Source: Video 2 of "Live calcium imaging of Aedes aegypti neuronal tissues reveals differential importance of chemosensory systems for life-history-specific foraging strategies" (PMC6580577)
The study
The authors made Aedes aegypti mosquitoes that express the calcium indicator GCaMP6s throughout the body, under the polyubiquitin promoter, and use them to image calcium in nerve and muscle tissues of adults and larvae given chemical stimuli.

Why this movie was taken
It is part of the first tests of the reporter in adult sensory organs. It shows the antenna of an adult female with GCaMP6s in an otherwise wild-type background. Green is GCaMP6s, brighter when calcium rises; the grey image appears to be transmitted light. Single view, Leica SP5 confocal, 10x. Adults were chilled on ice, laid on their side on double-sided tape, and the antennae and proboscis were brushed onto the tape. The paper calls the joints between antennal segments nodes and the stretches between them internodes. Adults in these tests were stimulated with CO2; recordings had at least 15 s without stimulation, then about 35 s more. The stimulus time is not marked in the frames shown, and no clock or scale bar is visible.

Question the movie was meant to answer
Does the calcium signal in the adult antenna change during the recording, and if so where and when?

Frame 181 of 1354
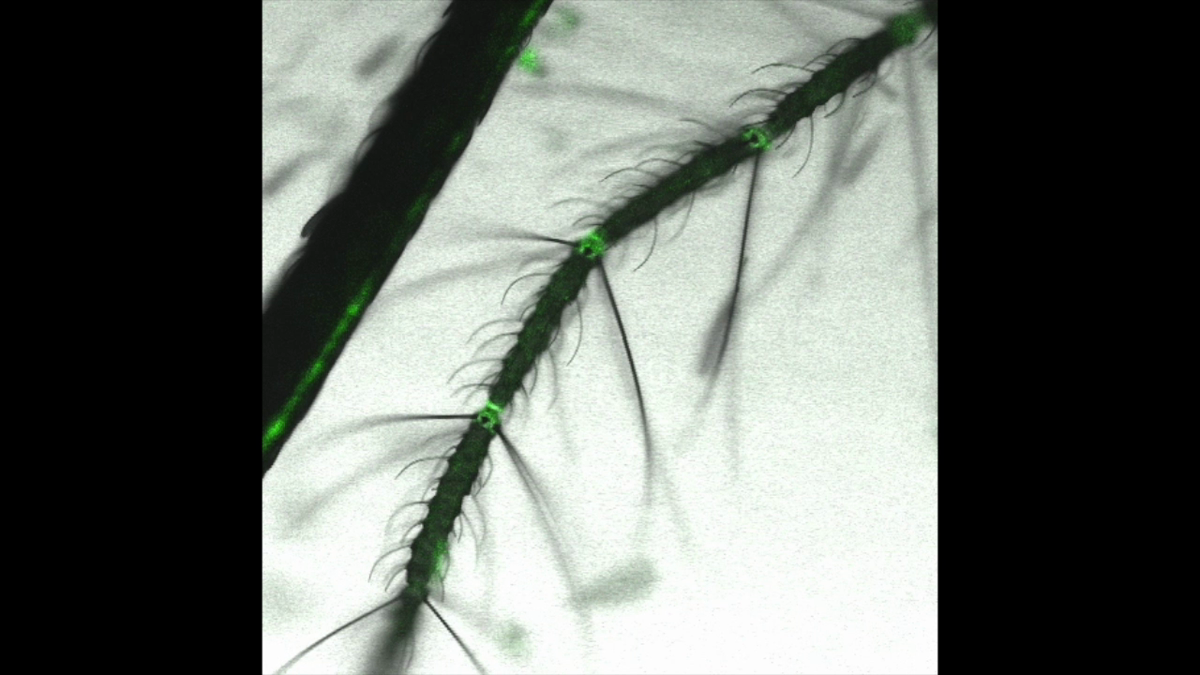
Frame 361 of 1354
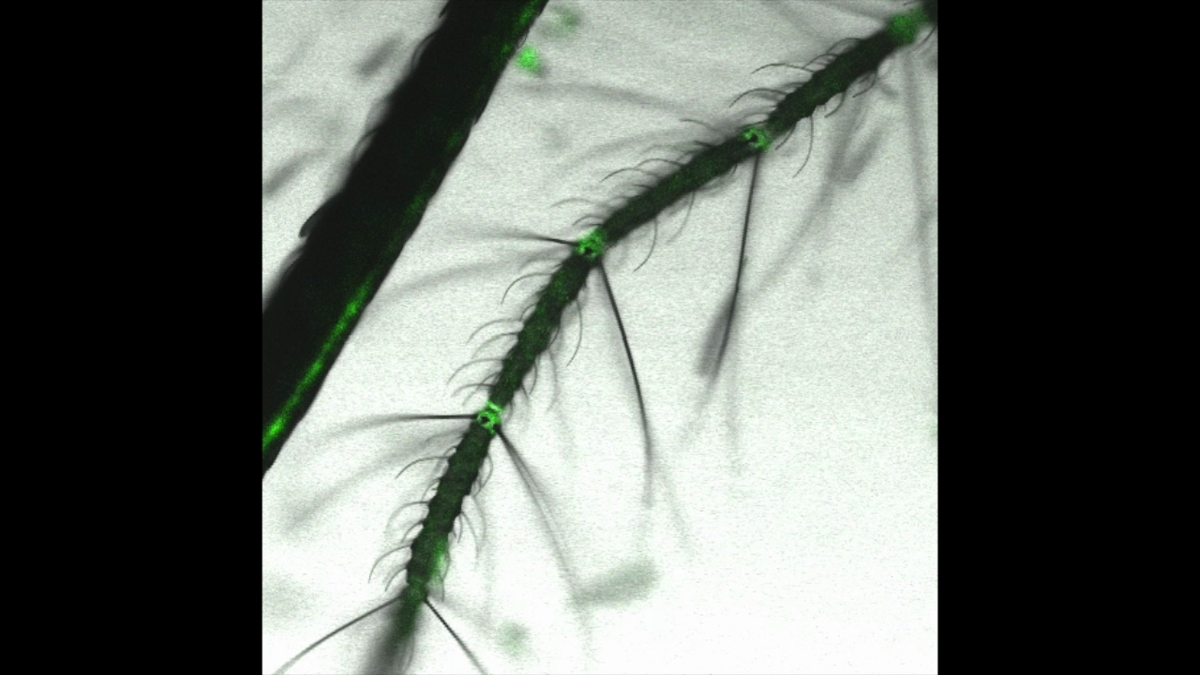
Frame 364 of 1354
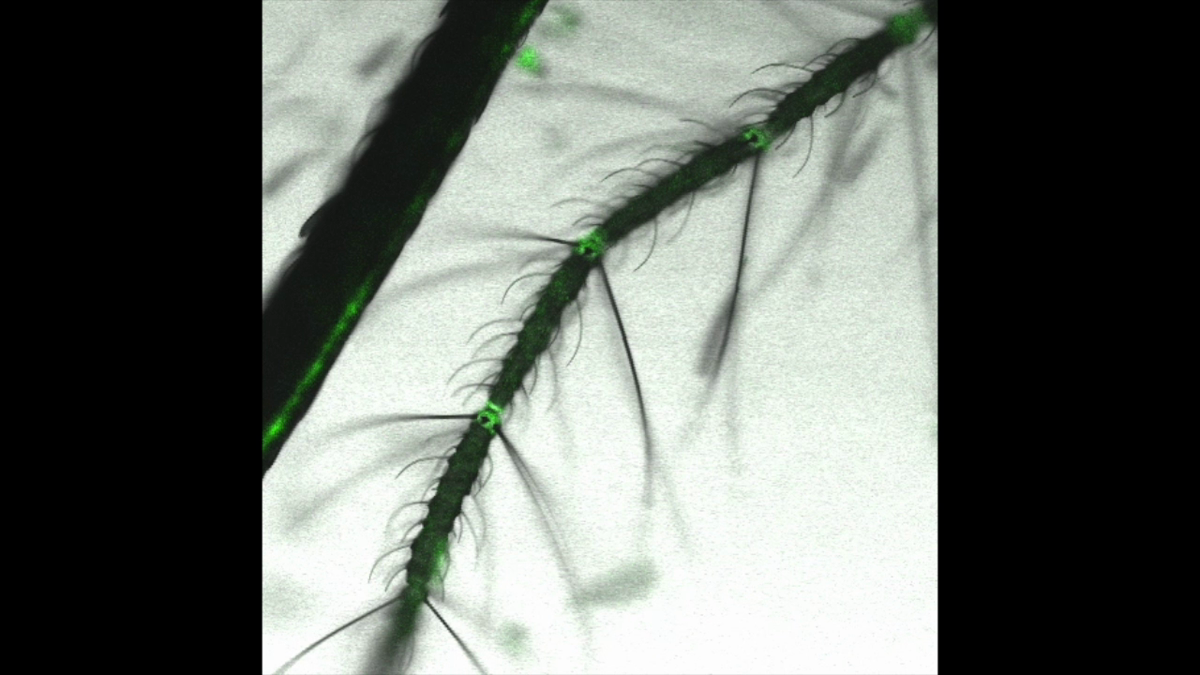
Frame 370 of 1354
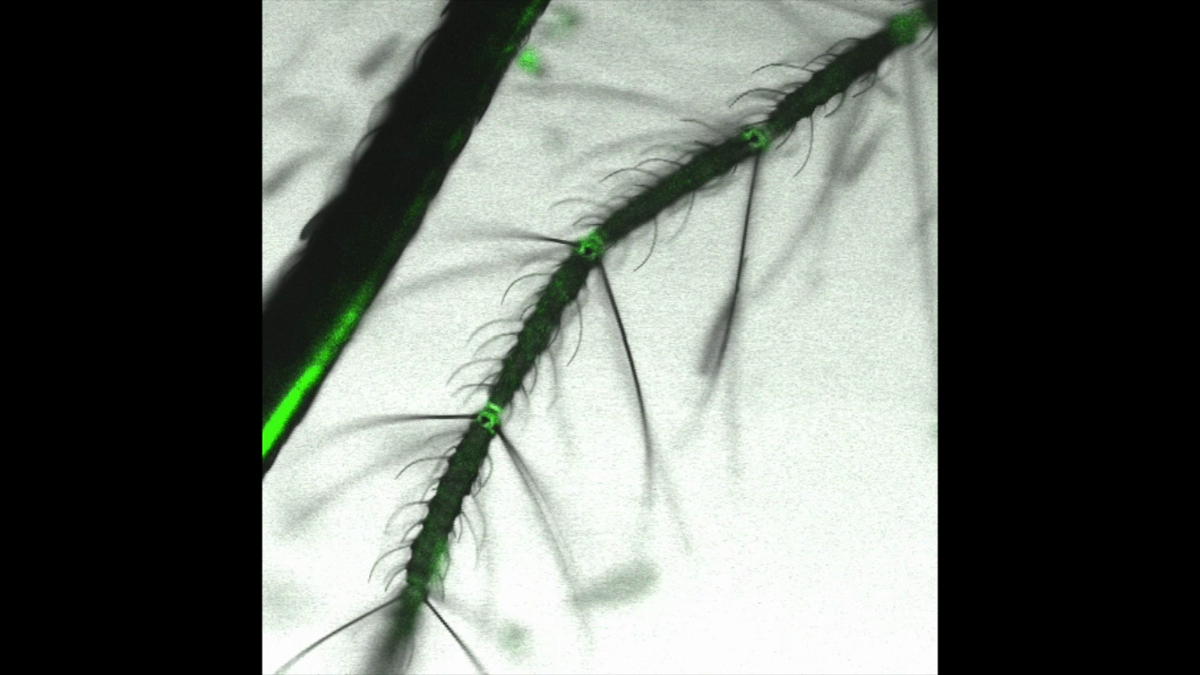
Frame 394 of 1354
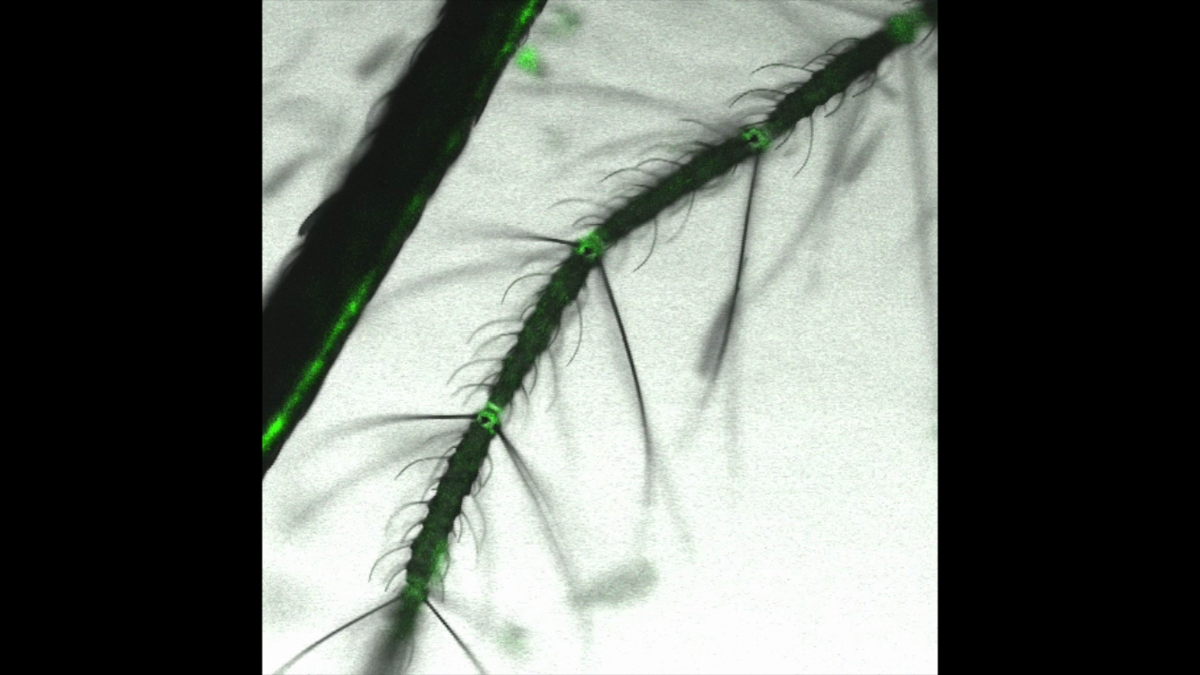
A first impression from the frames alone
Two neighbouring compartments of one antennal joint signal separately, sometimes in opposite directions. Frames: the band brightens early (about frames 155-310), fades while the socket ring gains (about 310-619), brightens strongly again without the ring (about 1006-1276), then eases slightly as the ring gains at the end. The antenna does not move visibly. Inference: the joint holds at least two cell groups with separate calcium control, perhaps epidermis under the flexible joint membrane and the neurons or support cells of the bristle sockets. The second band event lasts 10 s or more, which fits slow non-neuronal signalling or sustained firing better than one burst. The background treats a node as one unit, so this subdivision is unexplained.

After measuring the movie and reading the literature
Two parts of one antennal joint signal separately
At one of four resolved joints of a single mosquito's antenna, a narrow band at the flexible joint membrane twice brightened three- to four-fold in a calcium reporter while the ring around the neighbouring bristle bases changed little or later, so that joint contains at least two separately changing parts, whose cell types are unknown.

Untested first: there is no calcium-insensitive control, cell marker, z-stack or second animal, so the cause and the cell types remain inference.

A female mosquito antenna is a chain of segments, each with a whorl of touch bristles at its base. In this recording of a body-wide calcium reporter, the first reader saw two parts of one joint brighten at different times. At that joint the observation holds.

The 1354 frames contain 59 real scans. A narrow band across the middle joint rises from 36 to 115 units in about three scans, fades to 30, then rises to 117 and stays above 94 to the end; noise is about 2.5. The bristle-socket ring beside it gains modestly and later in the first event, rises 90 to 119 while the band fades, and stays flat at 56 +/- 2 in the second. Scan-to-scan changes are unrelated (r = -0.01, shift p = 0.92). Drift is at most 0.15 pixel, and blur does not raise the band. A disturbance at frames 769-862 makes ring dimming then unsafe as calcium.

Three corrections follow. The band lies on the head side of the whorl, at the pale joint membrane. 'Opposite' describes two short intervals; slow levels rise and fall together over most of the movie. And it is not a general rule: the split is clean at 1 of 4 resolved joints, partial at a second, where the band event spreads down the ring's side, and absent at two, where strip and ring rise together (level r 0.90 and 0.96). No other movie opened resolves the joints.

The band may be epidermis at the thin membrane, or tissue seen through it. A trunk-wide nerve signal is unlikely, since the second event occurs at one joint only. Ring rises cluster after a proboscis flash and bristle movement, which suits touch-sensitive sockets, but this is a single coincidence.

The paper reports node changes as not significant over six replicates and, in the passages read, does not divide a node. Its Fig S1B image could not be opened, so its traces are unseen. Fly epidermal cells are known to signal calcium themselves, with only some cells responding, and fly bristles recruit an epidermal partner. Ten searches found no report of separate compartments at an antennal joint. It is real at one joint, of modest interest, and a caution against averaging a node as one unit.

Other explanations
1. Focus, tilt or drift swapping band and ring (about 5%). Against: drift 0.15 px or less, steady sharpness in event 1, blur does not raise the band, ring flat while band gains 3.9-fold. For: no z-stack; a real disturbance at 769-862.

2. Band is a window onto a deeper structure (antennal nerve, vessel, glia) hidden elsewhere by dark cuticle (about 25%). For: cuticle is thin there. Against: event 2 has no partner at the other 3 joints, so it is not trunk-wide; a local patch remains possible.

3. Blood-cell or fluid movement, not calcium (about 7%). Against: same strip shape twice, no displacement. Not excluded without a calcium-insensitive reporter.

4. CO2-evoked neuronal response (about 5% for band event 1; untested for event 2, since stimulus time is unmarked). Event 1 begins near scan 7; the paper states at least 15 s unstimulated but this movie's scan interval is not given.

5. One cell type whose cells simply fire asynchronously (about 20%, overlaps the main reading): fits N3, where the event crosses from band to ring side.

6. Taping or chilling damage as the trigger: a cause, not exclusive; untested.

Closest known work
Nearest opened: PMC12068870 (passages): Drosophila larval epidermal cells give their own calcium responses; 51% stretch-sensitive, 35% respond to laminar flow. Same: epidermis signals calcium with cell-to-cell differences. Differs: larval or dissociated cells, applied stimuli. LEFT AS NEW: only the description of separate timing in a membrane band and the bristle ring at one adult mosquito antennal joint.
PMC6580577 (source, opened in passages): same movie, whole nodes, not significant.
PMC10104782 (opened in passages): an epidermal F-Cell wraps each adult Drosophila touch bristle and is needed for touch; no such joint recording seen in the passages.
PMC8777253 (opened in passages): antennal neuron-support cell interaction and innexins in Drosophila.
PMC7106743 (opened in passages): Anopheles antennal GCaMP6f limited to Orco neurons in one segment.
PMC1532926 (opened in passages): Anopheles antennal bristle anatomy.
PMC3629559 (abstract only): wound calcium flash in Drosophila embryo epidermis.

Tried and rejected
Duplicate frames: only 59 scans are independent.
Lateral drift or blur as cause of the band events: rejected.
Consistent opposite regulation: rejected; levels r = +0.67 in two of three windows.
General rule for antennal joints: rejected on this movie; clean at 1 of 4, partial at 1, absent at 2.
N3 as a clean repeat: rejected; its event spreads to the ring side.
Trunk-wide nerve signal: event 2 only at N4.
Wave along the band or from joint to joint: halves rise almost together; N3 leads N4 by one scan in event 1 only; not supported.
Three-part NMF hints at further subdivision of rings: components not unique, not claimed.
'10 s or more': scan interval not given for this movie; only scan counts are stated.

